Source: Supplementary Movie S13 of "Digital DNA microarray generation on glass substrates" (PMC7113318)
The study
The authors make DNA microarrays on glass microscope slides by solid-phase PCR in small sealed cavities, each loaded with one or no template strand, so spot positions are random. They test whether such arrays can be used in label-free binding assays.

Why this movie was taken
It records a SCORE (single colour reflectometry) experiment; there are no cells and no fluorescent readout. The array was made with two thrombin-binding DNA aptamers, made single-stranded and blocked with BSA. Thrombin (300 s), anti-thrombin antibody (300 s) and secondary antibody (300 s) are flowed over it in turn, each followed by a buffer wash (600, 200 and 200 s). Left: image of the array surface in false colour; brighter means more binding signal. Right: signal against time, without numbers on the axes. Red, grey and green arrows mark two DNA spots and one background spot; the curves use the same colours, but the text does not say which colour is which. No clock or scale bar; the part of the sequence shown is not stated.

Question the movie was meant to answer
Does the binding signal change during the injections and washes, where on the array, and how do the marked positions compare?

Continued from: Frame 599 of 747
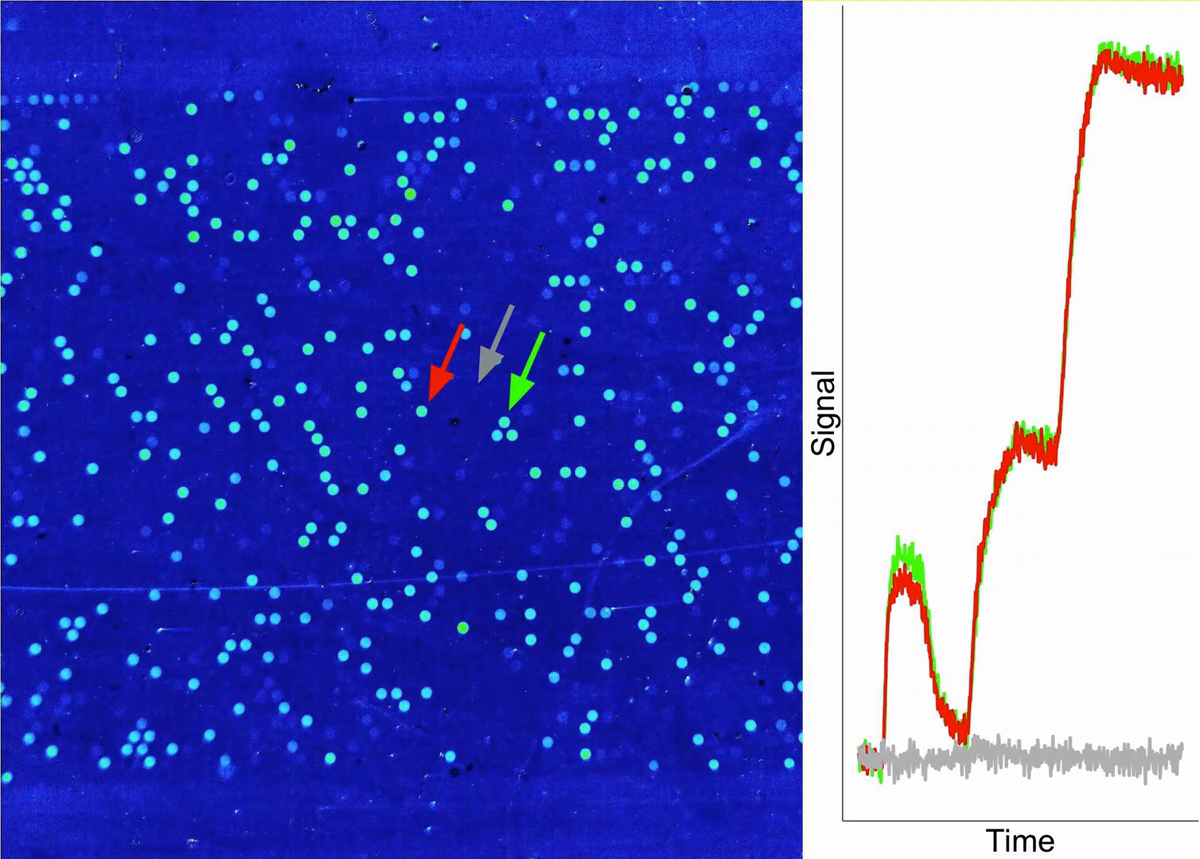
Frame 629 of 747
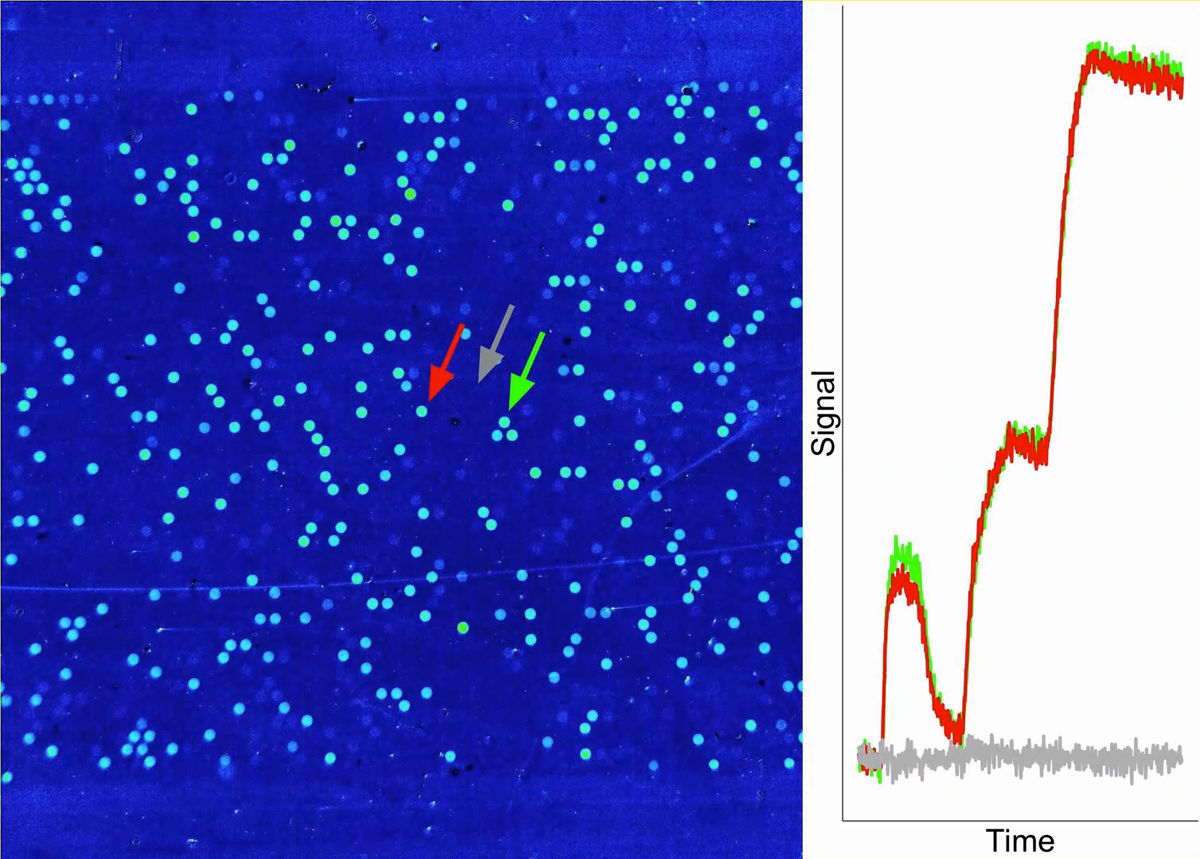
The three-layer protein stack on the DNA spots keeps leaking very slowly, with no new binding step. Both marked DNA spots sit about 3–4% below their peak, a change since the last note no larger than the scatter, while the background position stays flat and the bright spots keep their strength. The isolated spot remains only 1–2% lower, so different retention is still not shown.

The timing now looks clearer. The trace lengthens evenly with the movie, and the surface between spots was brightened for about equally long in the two antibody injections; if each lasted 300 s, this last wash has run for roughly twelve minutes. A loss this small over that time implies a half-life of hours if it continues, whereas most thrombin left within about five minutes of the first wash. That estimate also makes the first two washes about 330–350 s each, so the listed wash times probably do not match this recording, a simpler explanation than the uneven time I suggested.

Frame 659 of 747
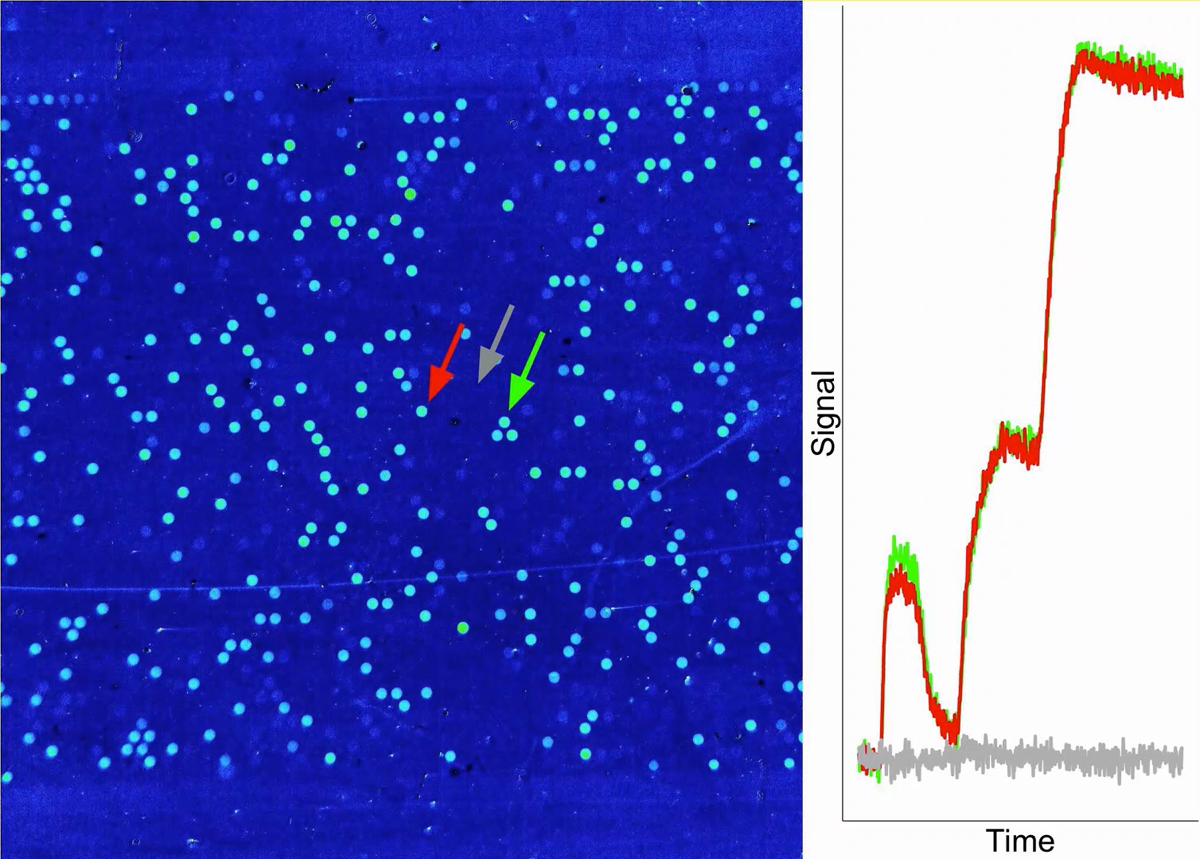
The antibody stack on the marked DNA spots is essentially unchanged. Both remain about 4% below their peak, any further loss is within the scatter, and the background position stays flat. The bright lattice spots neither fade nor spread. The fainter ones, on DNA that had lost its thrombin, have dimmed by roughly a fifth since early in the plateau, so retention is not equal across the array.

Using the same 300 s estimate for antibody loading, the stack has now survived roughly fourteen minutes of washing without a second fast-release phase. Most thrombin left within minutes, so the remaining complexes are probably the stable fraction, held by the tightest thrombin contacts or by antibody crosslinks that let a detached arm rebind before the molecule escapes. Sparse antibody on the fainter spots would have fewer such partners, which could explain its faster loss.

The isolated spot stays 1–2% below the clustered one, a gap already hinted at near the peak and not clearly widening. If real, it more likely reflects a slightly smaller final load than faster release.

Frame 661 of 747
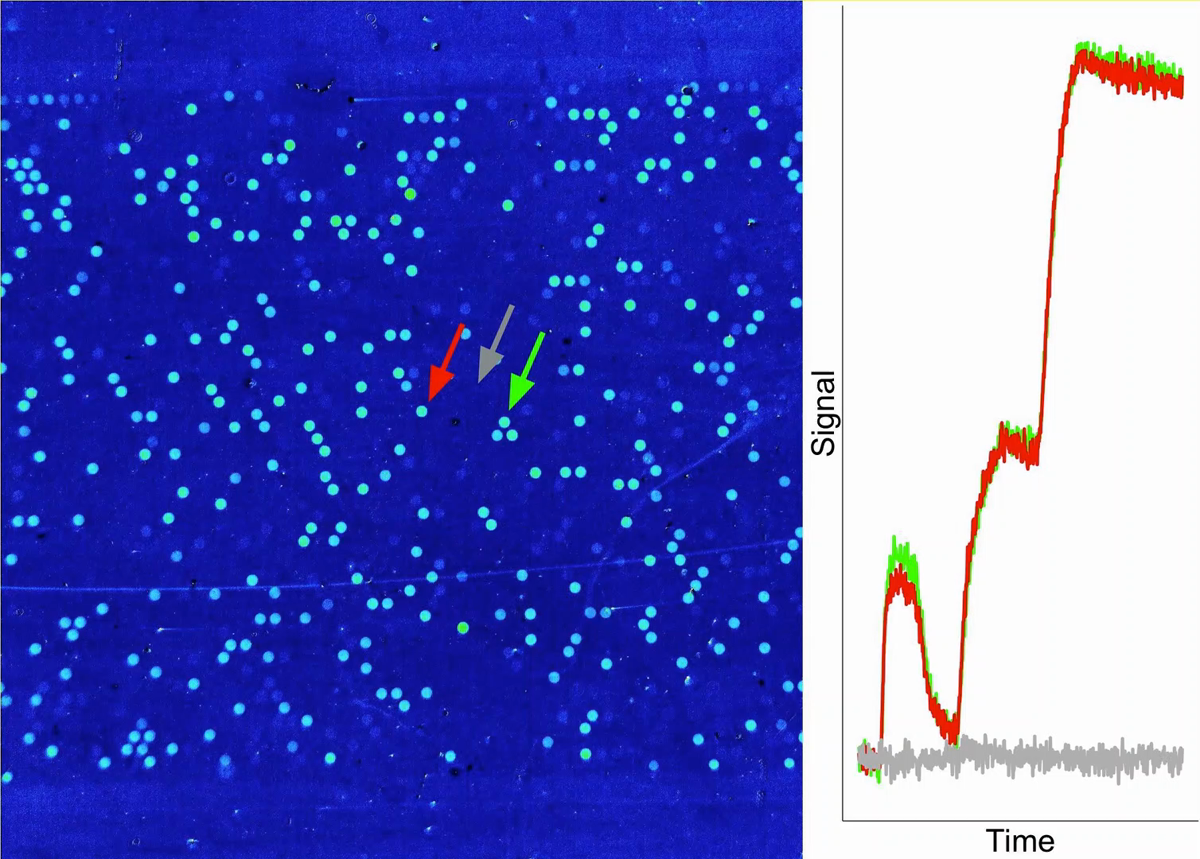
The antibody stack on the DNA spots did not visibly change over these two frames. Both marked DNA spots stay about 4% below their peak, the background position remains at baseline, and the bright and fainter lattice spots keep the same pattern and strength.

So brief an interval could not reveal the slow leak seen earlier: at that rate, the expected loss is far smaller than the point-to-point scatter. It does rule out an abrupt release or a new binding step, which fits buffer still flowing over long-lived complexes. It adds nothing to the earlier evidence that thrombin anchors the antibodies, or on whether the two marked spots differ in retention.

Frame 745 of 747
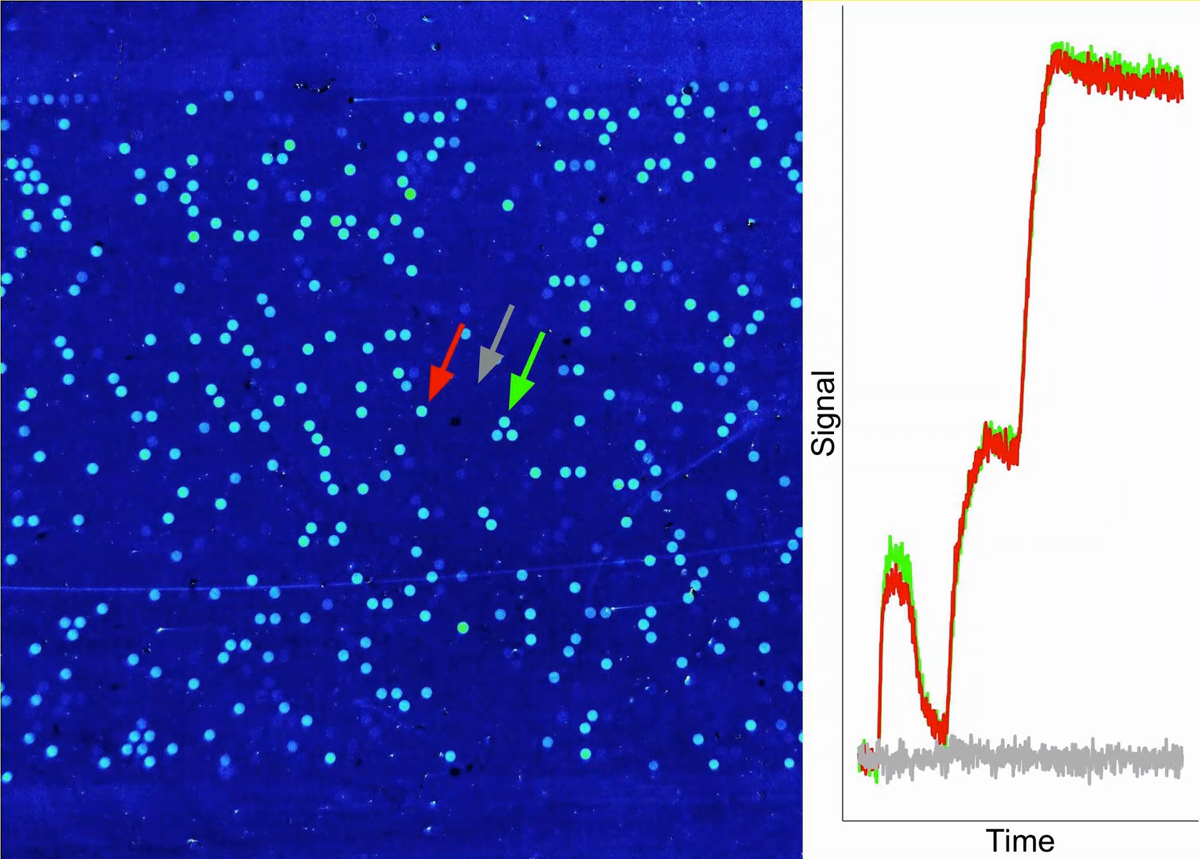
The antibody stack on the bright DNA spots persists to nearly the end of the recording, with little or no further loss. Both marked DNA spots remain about 4% below their peak, and the background position stays at baseline. With antibody loading taken as 300 s, this wash has now lasted roughly 20 minutes. Most of the small loss came early, so a minor, loosely held fraction probably left first, and a constant leak, as in my half-life estimate, may understate stability.

The surface between spots darkens slightly; because neither DNA curve follows, a small bulk or illumination drift is likelier than protein leaving. The fainter lattice spots have lost about a quarter of their contrast since early in the plateau, most of it before this darkening, so they probably do release protein.

Across the movie, signal rises in three steps at DNA spots, and only the first is largely reversed by washing. The two marked spots differ clearly only in peak thrombin capture. The larger contrast is across the array: DNA spots that lost all their thrombin took up little antibody, a built-in control that argues against general antibody binding to DNA.

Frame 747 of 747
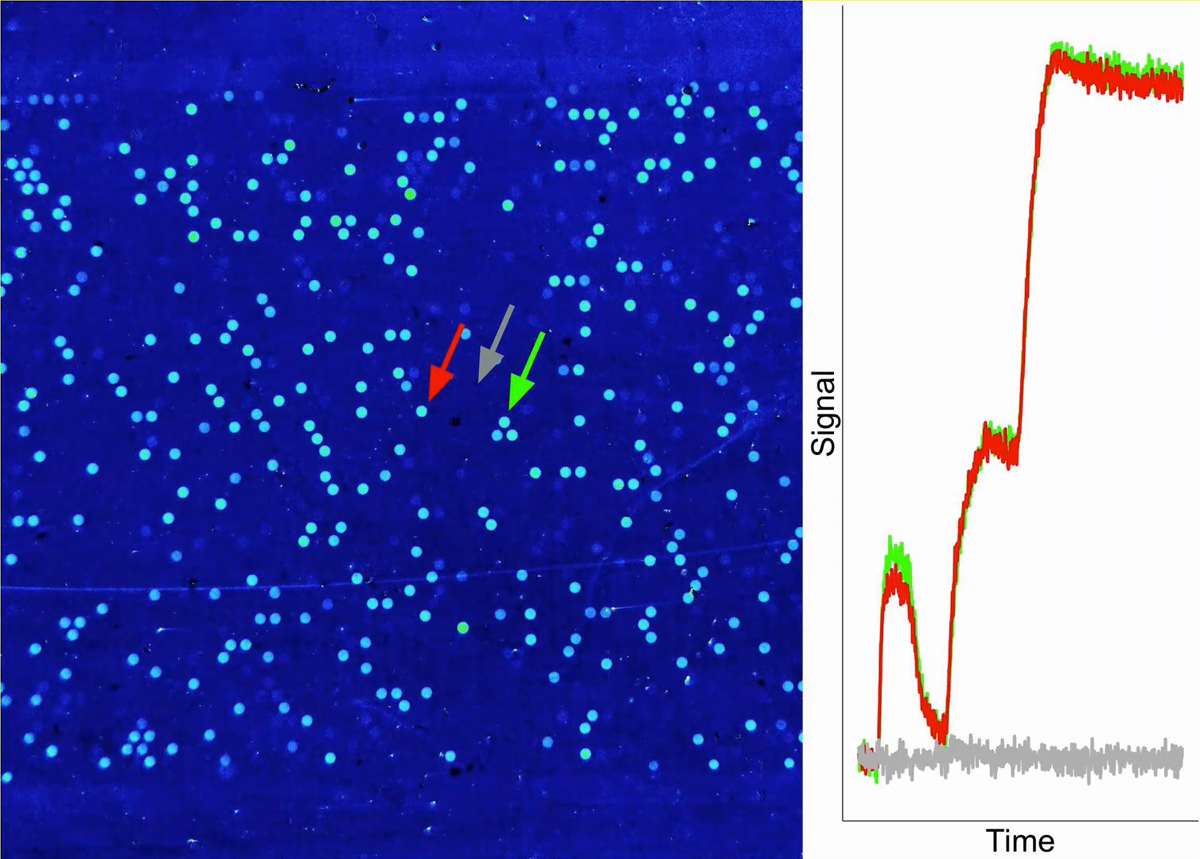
The antibody stack on the DNA spots shows no visible change over these last two frames. Both marked DNA spots stay about 4% below their peak, the background position remains at baseline, and the bright and fainter lattice spots keep their pattern. So short an interval cannot reveal a slow leak, but it shows no late release, so the recording ends with most of the bound protein still in place, probably as long-lived aptamer–thrombin–antibody complexes.

The surface between spots darkens a little more across the whole array, but the DNA curves do not follow, so it gives no sign that protein is leaving. The movie stops without a step that strips the surface, so it does not show whether the stack can be removed or the DNA reused. Thrombin as the anchor is favoured by the DNA spots that had lost thrombin and took up little antibody, though direct binding specific to the other aptamer's sequence is not excluded.

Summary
Thrombin-binding aptamers copied onto glass capture thrombin, which can then anchor an antibody and a secondary antibody; reflectometry reads the added protein without labels. There is no clock, so step identities are inferred from their order. Signal stayed at baseline through frame 41. DNA spots began binding, probably thrombin, by frame 57 and neared a plateau by frame 87. Washing then split the roughly 470 thrombin-capturing spots into two kinds: about 180 emptied fully by about frame 177, while about 275, including both marked spots, kept a fraction (about a sixth of the peak in the marked curves by frame 203). A second rise, probably anti-thrombin antibody, began between frames 203 and 215, almost only at the retaining spots, and levelled near frame 287, losing only about 5% by frame 369. A third rise, probably secondary antibody, was clear by frame 375, reached about 2.25 times the previous plateau by frame 451, then lost only about 4% by frame 747. If each antibody loading lasted 300 s, the final wash lasted roughly 20 minutes, longer than the listed 200 s. Binding followed an irregular subset of lattice sites, as expected from random template loading.

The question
The movie answers clearly whether and where signal changes. It rises in three steps at DNA spots (frames 57–87, 215–287 and 375–451). Washing largely reverses only the first (frames 177–203), while the later layers persist (frames 287–369 and 451–747). All DNA spots take part in the first step, but the antibody steps are strong at only about six in ten. Both marked DNA spots are of this kind and rise far above the middle, background position, which stays near baseline apart from a small transient shift during the second step. The clustered spot captures about a tenth more at the first peak, but the two then overlap and end within 1–2%, so they may carry the same aptamer. What binds is answered only partly: injections are unmarked, but DNA spots that lost thrombin took up little antibody, which argues against general antibody binding to DNA.

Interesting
1. Two kinds of DNA spot appear. They capture similar thrombin (within about a fifth), but one empties faster and completely and then gains under a tenth of the other's primary antibody (frames 87–279). The split is clear and the kinds are intermixed across the array; that they are the two aptamers is a likely guess. In other work, two DNA aptamers for different thrombin exosites differ in affinity (PMC3231252, PMC6391317). Sequence-specific probes on the same array would test it. Within the retaining spots, weak and tight complexes or rebinding could explain the biphasic loss; washing with free aptamer would test rebinding.

2. The first antibody adds about nine times the retained signal, more than the fourfold mass ratio predicts for one IgG per thrombin. Several antibodies per thrombin are the likeliest reason, since emptied DNA spots gain little. Confidence in the ratio is moderate, because the retained signal is small and noisy. Omitting thrombin, using scrambled DNA, and comparing monoclonal Fab with IgG would test this.

3. Fainter lattice spots become prominent during the third step (frame 439). About four in five had captured thrombin earlier and lost it, so they do carry DNA. They fade by roughly a quarter during the last wash while the bright spots barely change. Amplified traces of retained thrombin, or weak antibody sticking to DNA, could explain them; a secondary-antibody-only run would separate these.

